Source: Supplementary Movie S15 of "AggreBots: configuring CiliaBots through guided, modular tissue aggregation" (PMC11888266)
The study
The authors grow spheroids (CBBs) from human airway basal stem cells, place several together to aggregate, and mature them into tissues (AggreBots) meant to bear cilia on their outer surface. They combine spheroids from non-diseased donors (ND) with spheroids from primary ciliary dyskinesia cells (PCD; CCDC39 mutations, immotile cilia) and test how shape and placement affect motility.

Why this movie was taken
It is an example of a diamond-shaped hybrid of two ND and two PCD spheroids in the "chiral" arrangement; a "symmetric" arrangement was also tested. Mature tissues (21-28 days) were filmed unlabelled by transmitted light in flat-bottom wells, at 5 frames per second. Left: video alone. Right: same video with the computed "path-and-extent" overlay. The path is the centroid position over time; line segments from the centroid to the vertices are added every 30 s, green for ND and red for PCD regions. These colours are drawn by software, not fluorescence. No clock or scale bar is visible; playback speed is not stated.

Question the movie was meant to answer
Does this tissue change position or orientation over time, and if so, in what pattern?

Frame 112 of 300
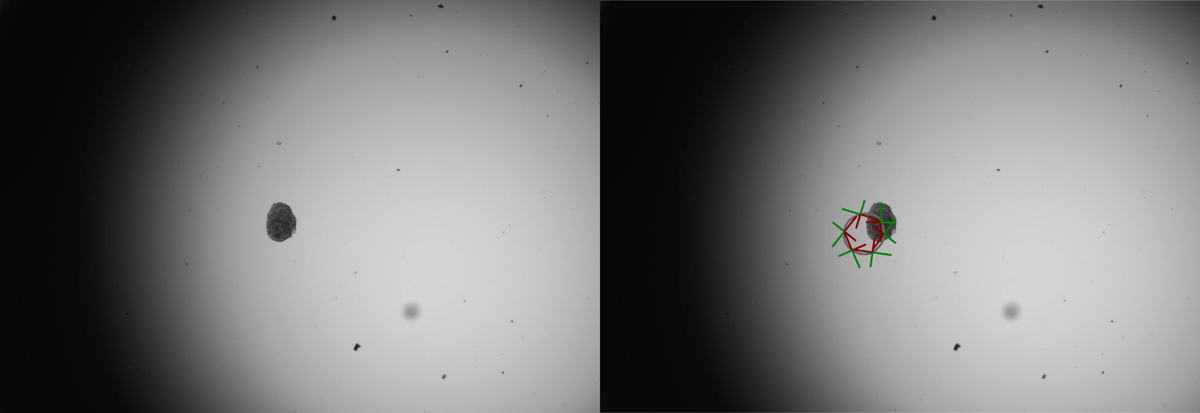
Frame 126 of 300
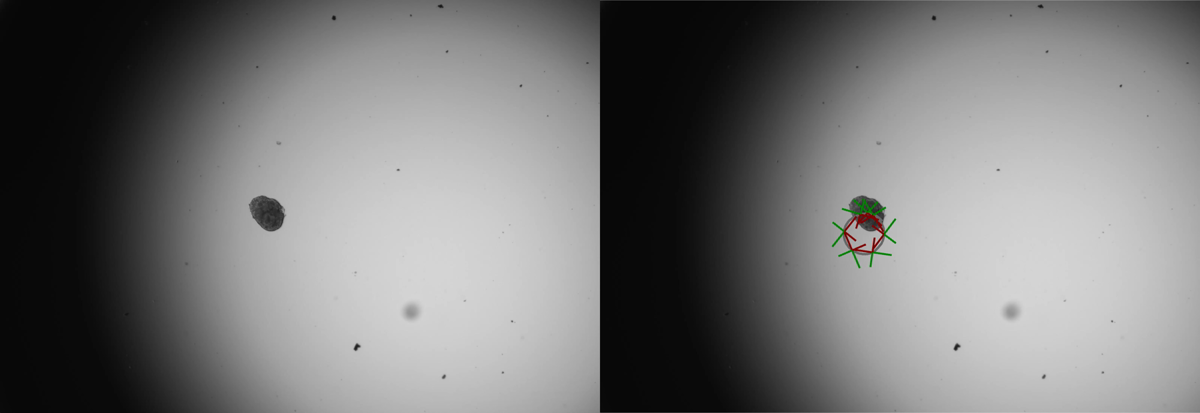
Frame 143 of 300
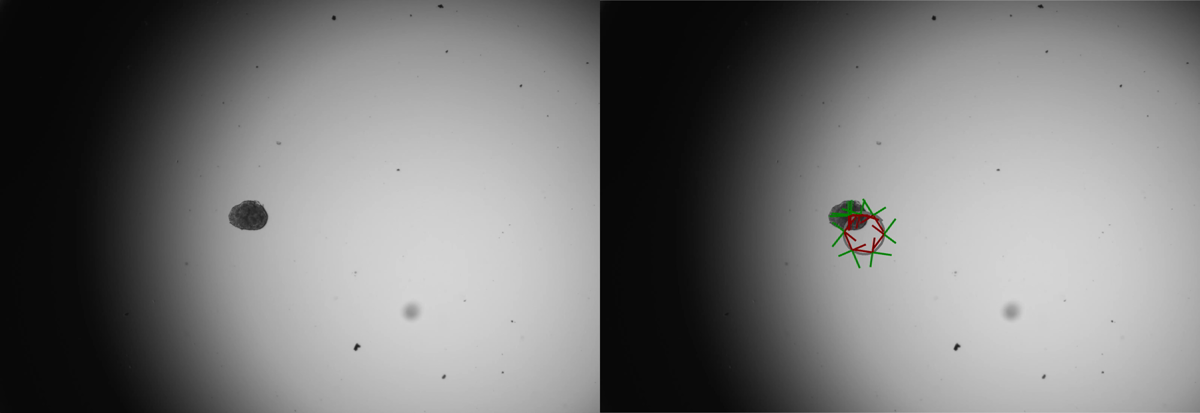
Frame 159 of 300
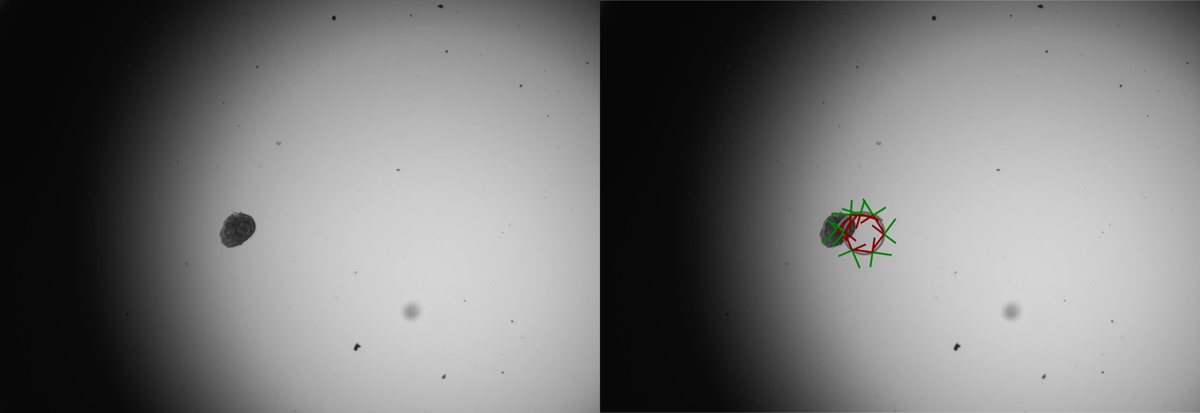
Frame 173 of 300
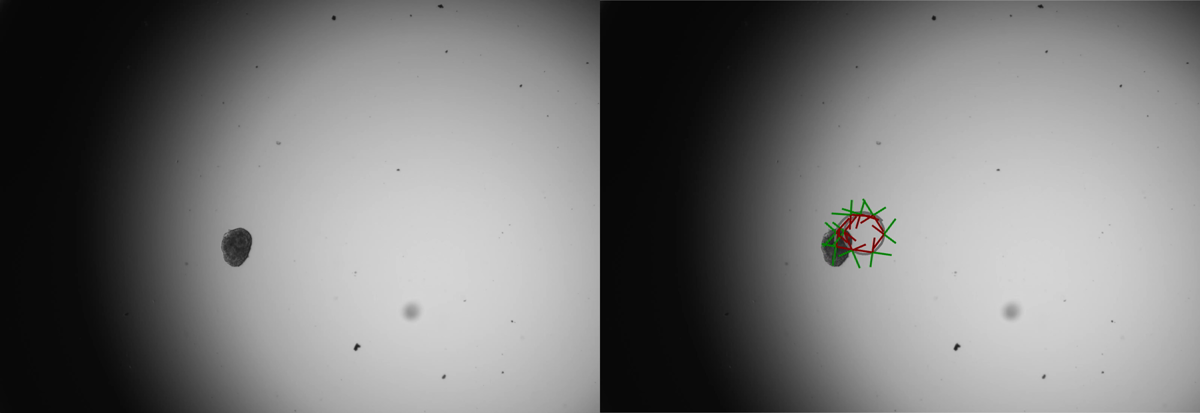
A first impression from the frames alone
The loop shifts in steps, repeatedly in one sector and in a similar direction. Comparing the tissue at matched headings separates true displacement from circling. Frames 1 and 112 nearly coincide. Displacement then builds through the outbound sector of lap two (about 126-180) to roughly 0.3 body lengths. It stays almost constant over the return sector: the pairs 86/220, 94/231, 103/240 and 112/248 give nearly the same offset. It grows again, broadly the same way, when the tissue re-enters the outbound sector in lap three (about 257-300). The return half of lap two is thus close to a translated copy of lap one, although it took longer. A steady uniform current should keep adding displacement during that slow phase. The ratcheting instead suggests that thrust relative to torque changes at particular headings or places, turning circling into directed migration. These are by-eye positions from one tissue with only two shift episodes.

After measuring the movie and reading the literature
Circling tissue drifts, but ratchet is not shown
In one filmed tissue of lung-lining cells, the swimming circle nearly closes on the first lap and then moves sideways by about a third of a body length per lap; the apparent step-wise "ratchet" rests on one ramp, not two, and steady drift of a slowly widening circle describes it at least as well.

This concerns one tissue, a chiral diamond of two motile and two immotile airway spheroids, circling on a flat plate for 2.4 laps. The reader proposed that its sideways shift builds in steps in one sector, like a ratchet. The decisive tests, many laps and tracers at tissue height, cannot be run on this file, so the cause stays unknown.

I segmented the tissue in all 300 frames. Tracking noise is about 0.1 pixel against a 39-pixel body, and fixed debris shows no stage motion. The main numbers hold. Same-heading displacement is 0.06 body lengths after the first lap, climbs during frames 126-181 to 0.28, and stays at 0.28-0.31 through the return half of lap two.

Only one of the two claimed steps is independent. Lap three is displaced from lap two by 0.28-0.36 body lengths, with no lasting rise. It grows only when compared with lap one, which counts the first ramp again. The argument against a current is also mistaken: a steady current gives a constant displacement between consecutive laps at matched heading.

Where the shift accrues depends on the template. With lap one, a nearly closed circle of radius 0.51 body lengths, the centre moves 0.281 in the outbound sector and 0.006 in the return. With laps two and three, radius 0.58, it moves 0.145 and 0.148.

I then compared models with the onset fitted for both. Steady drift with gradual widening leaves 0.033 body lengths, and reproduces the ramp and plateau. Drift gated to one half of the lap, also widening, leaves 0.037, or 0.039 for the reader's sector. Without widening the two tie, at 0.044 and 0.043. Adding a gated term to steady drift lowers the error to 0.029 at the cost of more parameters. The ratchet is therefore unnecessary but not excluded.

Two suspended specks drift left and upward, faster than the tissue, which drifts left and downward. Fluid moves in this well, at unknown height and from an unknown source. The immotile tissue in Movie S6 moved under 0.1 pixel, but may have been stuck.

All four other circling tissues show shifting loops. In the three with reliable orientation, ungated drift fits better than gated; in the fourth, gated is marginally better but both fit poorly.

The source paper describes this 'progressing spiral' motion, plots what appears to be this path in Fig. 5A vi, and reports only averages. Airway-derived Anthrobots also switch between circular and other paths. What is left is a change from a closed to a wider, drifting circle, seen once.

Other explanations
(1) Heading- or place-gated ratchet (the reader's). For: with lap 1 as template almost all of lap 2's shift falls in the outbound half; it ties with ungated drift when radius is fixed; a gated term added to steady drift lowers the error slightly. Against: 1 independent episode, not 2; it fits slightly worse once widening is allowed; 0 of 3 reliable other movies prefer it. About 15%; not excluded.

(2) Well current. For: 2 of 2 trackable suspended specks drift smoothly left and upward, at about 0.3-0.9 px/frame, over frames 1-206 and 3-293, faster than the tissue's mean 0.07 px/frame drift. Against: the vertical direction is opposite, and neither speck switches on near frame 113. Their height is unknown, and the flow may be the tissue's own. In S6 the immotile tissue stays put, but it could be stuck. The decisive test, tracers at tissue height, cannot be run on this file. About 20% as main cause. A steady current gives a constant displacement between consecutive laps at matched heading, so the reader's argument against it is wrong; but a current steady from frame 1 does not give the early ramp either.

(3) Stage drift, tracking or vignetting artefact: static specks fixed to 0.04 px, area stable to about 2%. Under 3%.

(4) Transient floor contact in frames 175-218: speed and turning fall together, radius stays 0.54 L, so the slow phase need not create a shift. Possible minor part; untested.

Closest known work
Nearest: PMC11888266 (opened): same movie, loop-de-loop described and path plotted. Left over: the within-lap timing, namely that lap 1 nearly closes while laps 2-3 are wider and drift, in one tissue. PMC12467051 (opened by keyword): published version, adds linear tendency and clusters; same difference. PMC10811512, Anthrobots (opened by keyword): human airway ciliated spheroids with circular, curvilinear and linear periods in 30 s windows, circular persisting with 92.1% chance; same kind of swimmer, but no drift of the circle centre in the passages read. PMC8355676 (opened by keyword): theory of steering microswimmers by background flow; general relevance only. PMC8431315 and PMC6336149 (not opened): circular swimming in sperm and circle-swimmer theory, leads only.

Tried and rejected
Steady drift from frame 1: not a full account (0.058 L; 0.047 L with widening). Outbound-only drift from frame 1: 0.061 L. Return-only drift: 0.064-0.068 L. Widening without drift: 0.155 L. My first comparison gave the ungated model a scanned onset but the gated one a fixed onset; a check scanned both, and the gap narrowed (0.033 against 0.037-0.039 L, and a tie without widening). Stage drift and duplicate frames: none found. First speck detections were mostly static debris; a local temporal difference showed two moving specks. A faint third streak was too sparse to track. A multi-movie flow map returned no output; a check replaced it for S6 and S13 only. S11's orientation is noisy, so its lap analysis carries little weight.

